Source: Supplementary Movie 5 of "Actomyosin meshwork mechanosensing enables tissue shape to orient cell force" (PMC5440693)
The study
The authors alter tissue shape and mechanics in living Drosophila embryos, and use a computer model, to study how cells orient the actomyosin cytoskeleton and force during ventral furrow formation.

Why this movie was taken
It is a control (Ctr-RNAi: shRNA against Rh3, a gene not expressed in the early embryo), filmed en face on the ventral side. Top panel: merge of the membrane marker Gap43::mCherry (magenta, cell outlines) and sqh::GFP (green, myosin regulatory light chain). Middle panel: sqh::GFP alone in grey. Per the general methods, myosin is a maximum projection of 2-5 µm of the apical region and membrane a single section 1-2 µm below. The paper's en face views have anterior left. Bottom panel: plot of mean cell anisotropy over time (length along a-p divided by length along d-v; 1 = isotropic; shading SD); the darker part of the curve marks the time reached. Arrowheads are the authors' marks on the myosin signal. The printed clock is in minutes, 0 to 7; 30 frames. No scale bar.

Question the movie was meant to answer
How do apical myosin organization and cell shape each change over time, and how do the two relate in timing?

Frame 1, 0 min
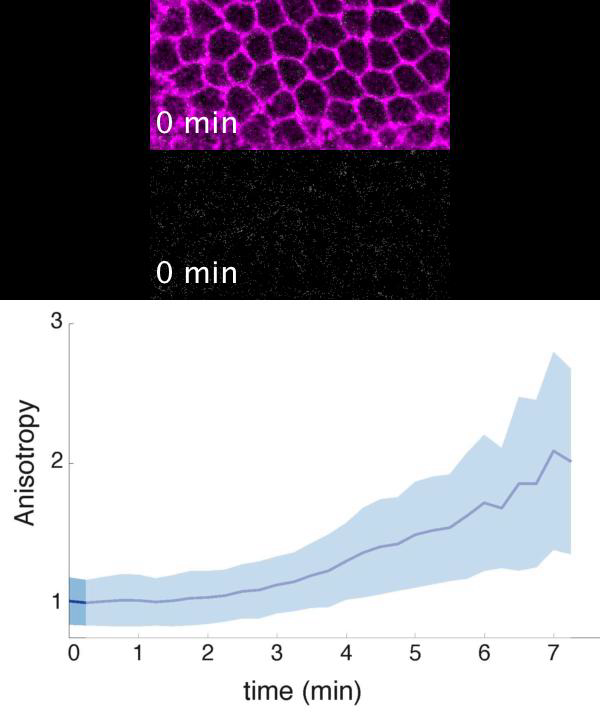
The ventral epithelium of this Drosophila embryo is a single sheet of newly cellularised cells, the presumptive mesoderm, about to fold inward as the ventral furrow. From other work, the transcription factors Twist and Snail turn on apical signalling (Fog and its receptors, T48, RhoGEF2) that activates Rho1 and ROCK. ROCK phosphorylates the myosin regulatory light chain, and myosin II then pulls on an apical actin mesh anchored to adherens junctions, so apices shrink and neighbouring cells become mechanically linked. The furrow is long along a-p and narrow along d-v, so the tissue yields more easily across its short axis, and constricting cells usually end up elongated along a-p. The control shRNA should leave this intact, letting the movie ask whether myosin becomes organised before, with or after cell shape changes.

The cells have not yet begun to contract. Sqh::GFP shows only scattered faint specks, with no clear apical clusters or fibres, so little myosin has been recruited to the apical cortex. Gap43 outlines rounded polygons of somewhat varied size with no common long axis, and mean anisotropy is about 1. Any tension now present is therefore probably low or balanced between the two axes.

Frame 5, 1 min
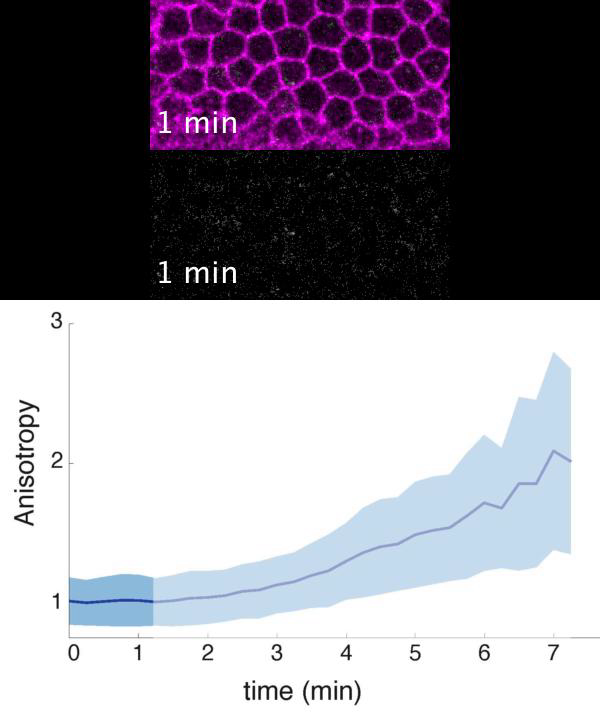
The cells remain at the threshold of contraction: apical myosin may be just starting to gather, but it is not yet changing their shape. A few sqh::GFP puncta now stand slightly above the scattered specks in isolated cells, but they are small, do not clearly persist from one time point to the next, and form no fibres between cells. From other work, Rho1 and ROCK first drive brief pulses of myosin assembly in the middle of the apex, out of step between neighbours. These puncta could be the first weak pulses, though at this signal level chance fluctuation cannot be excluded.

Gap43 outlines keep their rounded, polygonal shapes and their neighbours, and mean anisotropy stays at about 1 with an unchanged spread. Whatever force these few clusters produce is therefore probably too weak and too local to pull on the sheet as a whole, so the tissue's easier yielding along d-v has not yet been put to the test.

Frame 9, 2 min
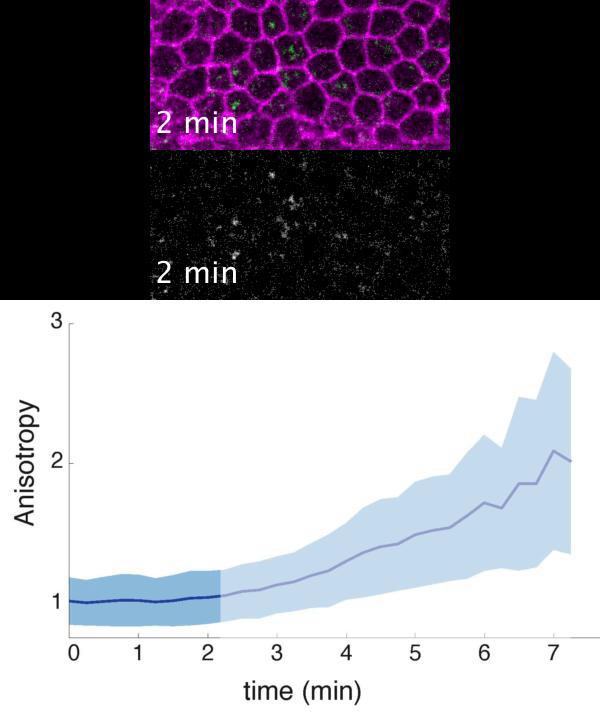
Individual cells have begun to assemble myosin at their apices, each on its own schedule. About a third of cells now hold distinct sqh::GFP clusters well above the background specks, mostly within the apex rather than along the Gap43 outlines. Over the minute, clusters brightened and faded within tens of seconds, in different cells at different moments, while neighbours stayed dark. This strengthens the earlier reading of weak pulses over chance fluctuation. Local bursts of Rho1 and ROCK activity probably drive them, with myosin disassembling before it can build a lasting network.

The clusters are compact, with no detectable shared orientation and no fibres joining cells, so each pull is probably roughly equal in all directions. Even so, the sheet has started to give: its d-v flanks have crept toward the midline since about 1.25 min, narrowing the tissue by about 3%, with no matching change along a-p. The cells remain rounded polygons, and mean anisotropy has edged up only to about 1.03, far inside its spread. Visible myosin recruitment thus precedes any clear elongation. The signal is still too dim to reveal an a-p bias even if one existed, leaving open which becomes oriented first.

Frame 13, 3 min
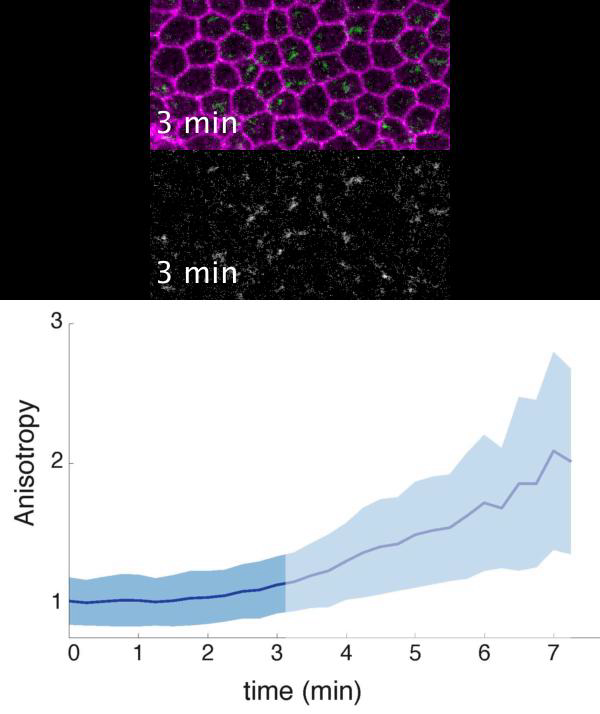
More mesoderm cells have switched on apical contractility, and myosin is beginning to persist as small patches rather than isolated dots. Sqh::GFP now marks many apices across the sheet. Some clusters still change brightness and form within 15 seconds, but others hold in the same cell over successive time points and spread into irregular patches or short strands. Rising Rho1 and ROCK activity is probably letting each pulse leave some myosin behind, as the ratchet-like behaviour described in other work would predict.

A few strands lie roughly along a-p, but others point elsewhere and none clearly links several cells, so shared alignment is not established. Mean anisotropy has meanwhile climbed to about 1.13, steadily rather than as flicker, although most Gap43 outlines still look like rounded polygons. Shape bias is thus emerging while myosin remains largely unaligned. This fits roughly undirected contraction meeting less resistance along d-v, but weak myosin alignment hidden by the dim signal could also contribute.

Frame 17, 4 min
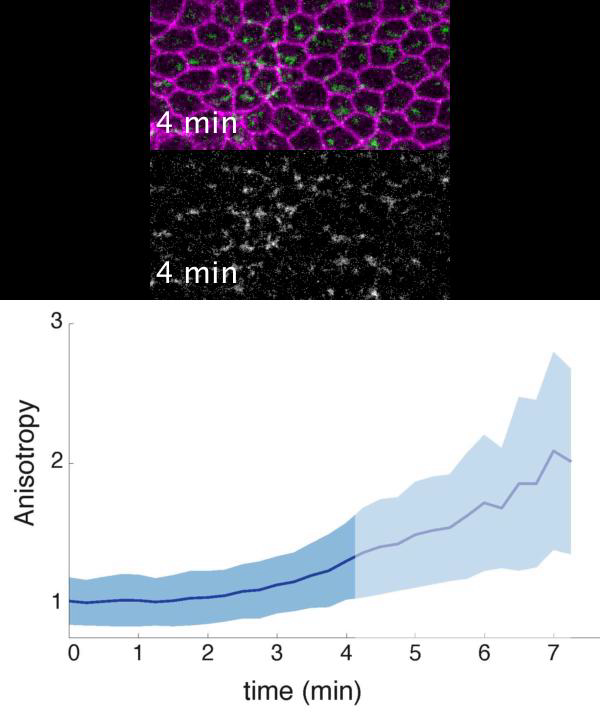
Apical contraction has become widespread enough to deform the sheet, and it is doing so unevenly. Sqh::GFP clusters now sit in about 90% of apices, up from about 65% at 3 min, densest in a group of small cells toward the anterior, while some larger neighbours hold little. Over this minute myosin-rich areas shrank more, and myosin-poor areas lengthened slightly along a-p, so strong contractors are probably stretching weaker neighbours.

The tissue narrowed by about 14% along d-v while keeping its a-p length. Mean anisotropy rose from about 1.13 to about 1.3, roughly twice the previous minute's gain. Its spread also widened, as expected if cells respond unequally, and many Gap43 outlines are now visibly longer along a-p.

Myosin has begun to share this order, but weakly. From about 3.25 min its patches and short strands carry a small a-p bias on average, although other directions remain common. An oblique strand formed along a cell border within about 30 seconds, then had largely broken into patches by 4 min. Such a strand probably reflects tension passing between neighbours through their junctions. Elongation is plainer to the eye than alignment, but both are present by 4 min. Easier yielding along d-v probably sets the initial shape bias, without the timing proving that it acts before myosin is oriented.

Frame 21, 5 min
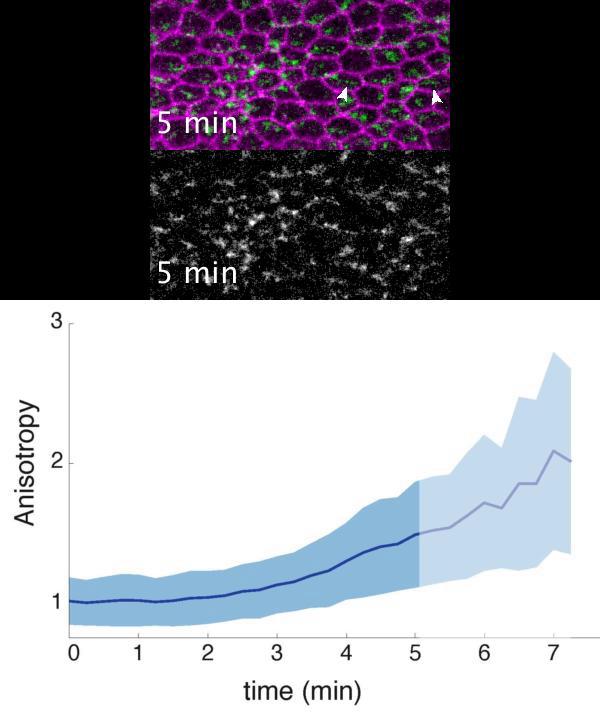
The mesoderm's apical myosin is quickly taking on the direction of cell elongation. The a-p bias of the whole sqh::GFP pattern roughly doubled over this minute, with its clearest first rise by 4.25 min. Thin strands running roughly along a-p now appear among the patches. The authors mark one at the posterior edge of the view from about 4.5 min and a second, less far posterior, by 5 min. They are faint and short, about a cell long, and many patches still lack a clear direction, so the alignment is a shared tendency rather than a supracellular cable network.

The tissue meanwhile narrowed by a further 18% or so along d-v, with no measurable shortening along a-p. Mean anisotropy rose from about 1.3 to 1.5, a gain like the previous minute's, and its lower SD edge now lies clearly above 1, so elongation is no longer confined to a few cells. Recognisable strands thus appear in cells that are already elongated, but the average myosin bias and the shape bias are growing together.

As d-v yields while a-p resists, tension probably becomes higher along a-p, and the actomyosin mesh may reorganise along that axis. Narrowing apices could also simply gather existing myosin into a-p strands, and timing alone cannot separate these.

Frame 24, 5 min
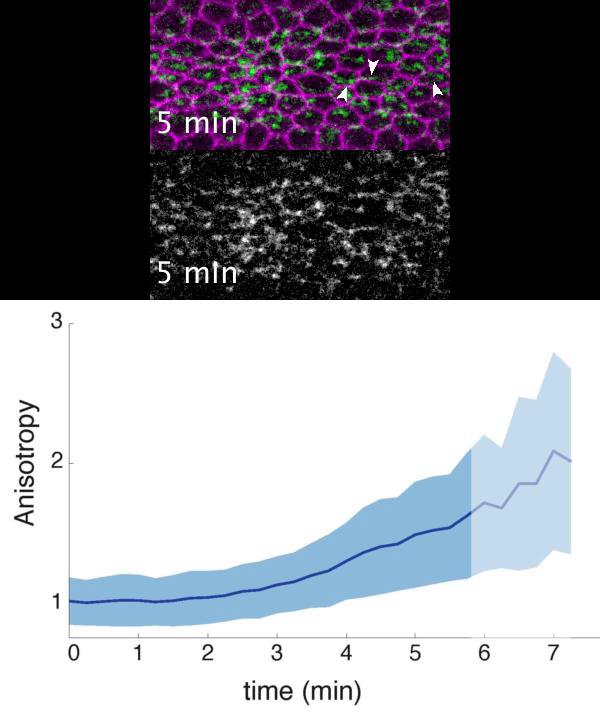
Neighbouring mesoderm cells are now joining their a-p myosin strands end to end while contraction keeps narrowing them along d-v. At 5.25 min the strand marked at 5 min had sharpened across one cell, and a second marked strand lay in the next cell toward the posterior, with a gap at their shared border. By 5.5 min the two met across that border as one continuous strand two cells long, and at 5.75 min it still crossed, though more unevenly. This probably means that the two apical networks pull on the same junction from both sides, so tension can pass between them along a-p. Elsewhere sqh::GFP is brighter but remains a mix of patches and short strands, not a continuous network. The average a-p bias of the myosin rose a little further by 5.25-5.5 min.

Mean anisotropy rose from about 1.5 to 1.6, with most of the gain in the last 15 seconds, and its spread widened. Myosin-rich cells are concentrated in a central band, while larger, rounder cells with less myosin occupy its d-v margins. The central cells are probably drawing these less contractile neighbours toward the midline. That fits d-v yielding while a-p tension holds strands taut, but a feedback in which aligned myosin now adds to elongation cannot be excluded.

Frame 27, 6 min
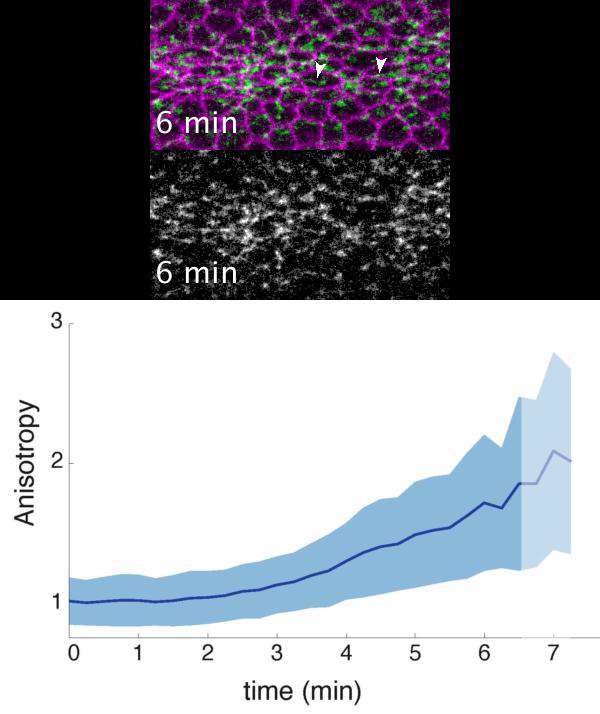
The mesoderm's central band is now contracting as a mechanically connected strip, accumulating more myosin within an a-p pattern that is already set. By 6 to 6.25 min, several roughly parallel a-p strands of sqh::GFP span the band, some crossing more than one cell. The two-cell strand became uneven near the shared border by 6 to 6.25 min, and the authors mark a new one midway along the strip from 6.25 min. By 6.5 min the strands are interspersed with dense patches, so this is still a remodelling meshwork rather than fixed cables. Myosin brightened further in the band, but its average a-p bias has changed little since about 5.25 min.

Central Gap43 outlines have collapsed into narrow, a-p-long slivers, while larger, rounder, myosin-poor neighbours have moved toward the midline, supporting the idea that they are being drawn in. Mean anisotropy reached about 1.85, mostly in the last 15 seconds; the small dip before that is within flicker. The upper SD edge rose to nearly 2.5 while the lower stayed near 1.2, so some cells are elongating far more than others.

Strands probably carry a-p tension between cells through adherens junctions. Elongation now grows without a matching gain in alignment, so it probably depends more on how strongly an already oriented meshwork contracts, and on how easily d-v yields, than on further alignment.

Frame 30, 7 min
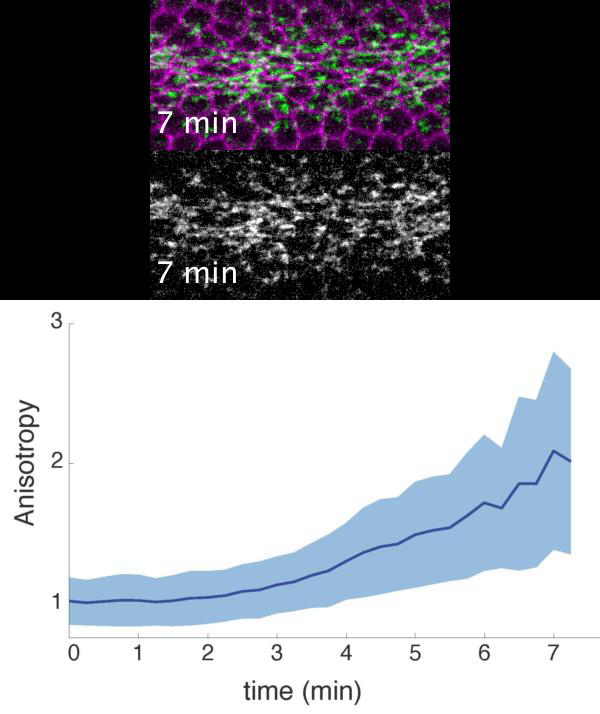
The mesoderm's apical myosin now forms its densest supracellular meshwork of this movie, dominated by a-p strands. At 7 min, sqh::GFP forms several roughly parallel strands along the central band, some spanning a few cells, with dense patches and gaps still between them. Signal is stronger, but the average a-p bias is only slightly, if at all, above that of 5.25-5.5 min. Junctions probably pass a-p tension from cell to cell, while the meshwork keeps narrowing the band along d-v, fastest where myosin is densest. Central apices are thin a-p slivers, and rounder cells at the margins, some with myosin patches and little aligned myosin, sit closer to the midline.

Mean anisotropy paused near 1.85, rose to about 2.1, then ended near 2.0. That last dip is within flicker, so it does not show cells relaxing.

Over the movie, myosin clusters with no detectable alignment came first, and shape bias was clear by 3-4 min. A weak a-p myosin bias was measurable from about 3.25 min, rose steeply to about 5.25 min and then levelled off, while anisotropy kept rising from 1.5 to 2. This overlap fits tissue geometry and the resulting tension orienting myosin, as reported for this tissue (PMC7054018), but it does not show which acts first, and alignment before about 2.5 min would have been too dim to detect. Testing cause requires changing tissue shape or mechanics, for which this embryo is the control.

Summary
The presumptive mesoderm turns many small apical contractions into a directional pull that narrows the sheet along d-v while its a-p length hardly changes. From other work, Rho1 and ROCK activate apical myosin, and adherens junctions pass its tension between cells. At 0-1 min, cells were rounded polygons with almost no apical myosin and a mean anisotropy near 1. By 2 min, about a third of apices held brief sqh::GFP clusters, and the sheet had just begun to narrow. From 3 to 4 min, clusters persisted longer and spread to about 90% of cells, anisotropy rose from about 1.13 to 1.3, and a weak a-p bias appeared in the myosin. That bias roughly doubled by 5 min as short a-p strands appeared. At 5.5 min two strands in neighbouring cells joined end to end across their border. The bias levelled off from about 5.25 min, while myosin kept accumulating in a central band and anisotropy climbed from about 1.5 to 2.0. By 7 min, several strands crossed cell boundaries along a-p-elongated apices, flanked by rounder cells. Probably, contraction met less resistance along d-v, and the resulting a-p tension organised myosin. Invagination itself is not shown.

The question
Myosin clusters without detectable alignment came first (1-2 min), and d-v narrowing began soon after. Clear elongation (3-4 min) and a-p myosin bias (weak from about 3.25 min, strong by 5 min) then developed in overlapping intervals. Distinct strands, about a cell long, were recognisable only from about 4.5 min, in cells already elongated. From about 5.25 min the two parted: alignment stayed nearly constant while elongation continued. The 4 min frame shows elongated cells with weakly biased myosin, and the 5.5 min frame shows a strand linking two cells.

The movie answers the timing question partly. Myosin recruitment clearly precedes elongation, but the order of alignment and elongation is not resolved: before about 2.5 min the signal is too dim to show alignment. The timing fits geometry and tension orienting myosin, for which other work gives evidence (PMC7054018), but one control embryo cannot establish cause or exclude feedback.

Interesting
1. Myosin accumulated unevenly, with a dense group of small anterior cells at 4 min beside larger, myosin-poor cells. Between 3 and 4 min myosin-rich areas shrank more, while myosin-poor areas lengthened slightly along a-p, as if strong contractors stretch weaker neighbours. The pattern is clear; its cause is uncertain. Live reporters of fog or T48 transcription, imaged with myosin in tracked cells, could test whether gene activation timing predicts it.

2. Anisotropy spread grew greatly, as central cells became slivers and marginal cells stayed rounder. Graded contractility along d-v is known in this tissue (PMC7054018) and could draw the margins inward passively. I am fairly confident of the pattern, less of passivity. Tracking shape and myosin by distance from the midline, then inhibiting central contraction optogenetically, would test it.

3. An oblique border strand largely broke up within about a minute near 4 min, whereas a marked a-p strand lasted at least 1.25 min and joined one in the next cell while remodelling. Tension might selectively stabilise a-p strands. This is speculative, from two examples. Measuring strand lifetime against orientation, then cutting tension by laser, would test it.

